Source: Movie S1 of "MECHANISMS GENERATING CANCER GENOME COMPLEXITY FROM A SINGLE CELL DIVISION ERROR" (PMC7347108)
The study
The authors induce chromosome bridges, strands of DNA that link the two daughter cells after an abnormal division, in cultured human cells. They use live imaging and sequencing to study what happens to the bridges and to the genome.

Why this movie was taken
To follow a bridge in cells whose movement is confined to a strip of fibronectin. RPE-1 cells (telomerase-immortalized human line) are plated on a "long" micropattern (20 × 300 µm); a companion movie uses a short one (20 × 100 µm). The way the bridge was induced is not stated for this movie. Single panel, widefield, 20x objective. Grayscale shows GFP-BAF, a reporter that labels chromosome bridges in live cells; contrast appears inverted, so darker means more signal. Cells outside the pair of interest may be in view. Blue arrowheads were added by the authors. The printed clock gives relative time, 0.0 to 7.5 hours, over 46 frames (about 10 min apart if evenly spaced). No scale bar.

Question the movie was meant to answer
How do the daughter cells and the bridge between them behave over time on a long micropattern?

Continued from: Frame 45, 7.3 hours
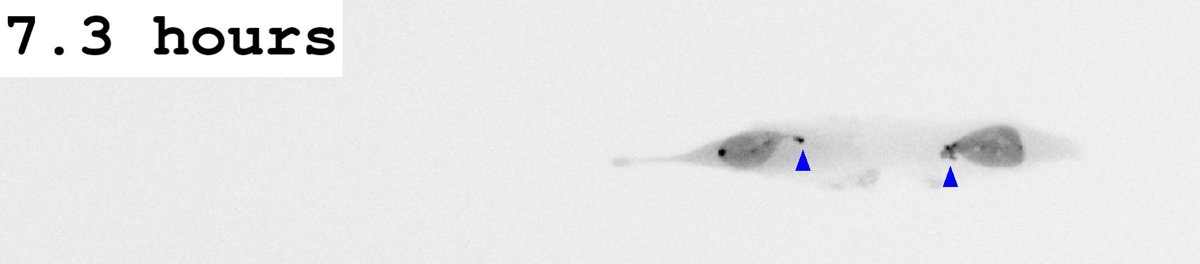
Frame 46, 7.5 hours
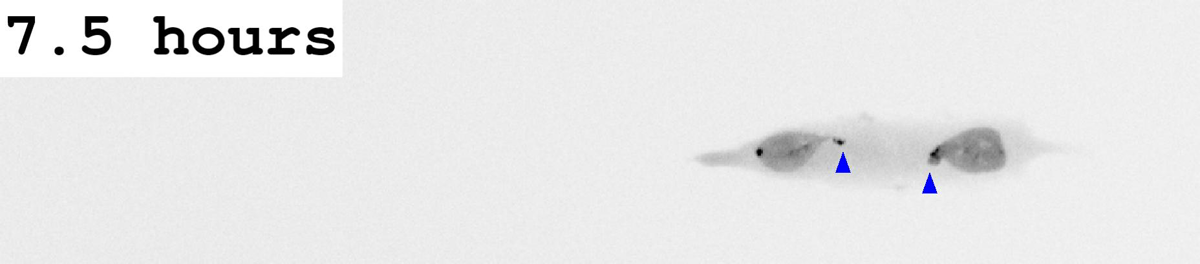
The sisters keep closing on each other while each carries its piece of the broken bridge at its leading side. The gap between the remnants shrinks by about 40%, and the capped daughter's nucleus moves about twice as far as its sister's. There is still no repulsion, though faint cytoplasm between the nuclei hides the cell boundary. The capped daughter's tail becomes shorter and thicker, its end moving faster than the nucleus, as expected when old adhesions release and actomyosin contracts.

The sister's foci gather again into a small mass at the nuclear taper, which weakens the fragmentation suggested at 7.3 hours. The mass regains little of the BAF lost by 7.2 hours, so that loss was not just a passing loosening of the coils. The capped daughter's stub keeps its length and focus, with its nucleus drawn to a point toward it, so both remnants are probably still attached.

About 3.5 hours after breakage, each daughter still carries a BAF-marked remnant, and the rear knob persists, though about half as large as just after the break. BAF therefore still marks abnormal chromatin, but it cannot show how much of the sister's bridge DNA entered the nucleus or whether the broken ends are repaired.

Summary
An RPE-1 cell rounds up by 0.7 hours and divides along its fibronectin strip by 1.7 hours, leaving daughters joined by DNA. As they crawl apart, GFP-BAF labels the bridge by 2.5 hours. BAF also gathers at the nuclei's outer poles, probably at envelope ruptures caused by actomyosin hauling nuclei against the tethering DNA. One outer focus fades; the other persists as a knob.

The bridge lengthens to roughly 150 µm, with uneven BAF labelling, until it snaps between 3.8 and 4.0 hours. One daughter has nearly stopped by then, probably at the strip's end, while its sister still pulls. The beads recoil toward the sister, showing that the DNA was under tension. She keeps most of the labelled bridge; the other daughter keeps a short stub.

The stub-bearing daughter reverses after 4.2 hours and follows her sister, who reaches the far end of the strip by about 5.5 hours. The sister's remnant gains BAF until 5.7 hours, then buckles, packs against her nucleus by 6.5 hours and steadily shrinks, while nuclear BAF about doubles. She reverses by 7.0 hours, her remnant loses most of its remaining BAF by 7.2 hours, and the daughters converge.

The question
The movie answers this clearly for one pair. With room to separate, the daughters migrate in opposite directions and stretch the bridge (2.5 to 3.8 hours). It breaks during interphase, about two and a half hours after the chromosomes separate (4.0 and 4.2 hours). Each daughter keeps a remnant, which shortens or folds beside its nucleus (4.8, 6.2 and 7.5 hours), and both eventually reverse. In the companion short-strip movie the nuclei stay close together, and the bridge is still visible about 14 hours after division, when one daughter enters mitosis.

The causal answer is only partial. Continued pulling, recoil and the short-strip contrast support force that depends on separation, but this is one pair per pattern. Other movies of the study show an actin-rich structure contracting just before breakage, and an intact bridge for hours after actin is disrupted, so local actomyosin contraction may matter as much as migration. Nucleases such as TREX1 have also been implicated in bridge cutting (PMC8160109) and are not excluded here. BAF cannot reveal DNA damage, repair or rearrangement.

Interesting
1. The bridge failed beside the mid-bridge beads in a stretch that had just lost about a third of its BAF, while an equally pale but shorter stretch on their other side held. Another movie of the study also shows a break in the taut region. Low BAF may therefore mark overstretched DNA without deciding which stretch fails; length, local damage or local contraction may. The break's position is fairly certain, its cause unknown. Test: image histone, RPA and actin with BAF, and perturb actomyosin or candidate nucleases.

2. The sister's remnant loses most of its BAF after packing against the nucleus, first gradually as nuclear BAF rises, then in one step. The bridge DNA may be taken back into the nucleus, or may stay outside after BAF leaves it. The loss is clear; the DNA's fate is a guess. Test: label histone and envelope with BAF, follow the cell to the next mitosis, then sequence the daughters.

3. One nucleus keeps a BAF knob for about five hours, through bridge breakage and reversal, though it shrinks by about half after the break. It may be herniated chromatin with slow or incomplete envelope repair, or a scar after repair. Persistence is clear, herniation moderately likely. Test: nuclear-import, lamin and ESCRT-III reporters, plus electron microscopy.

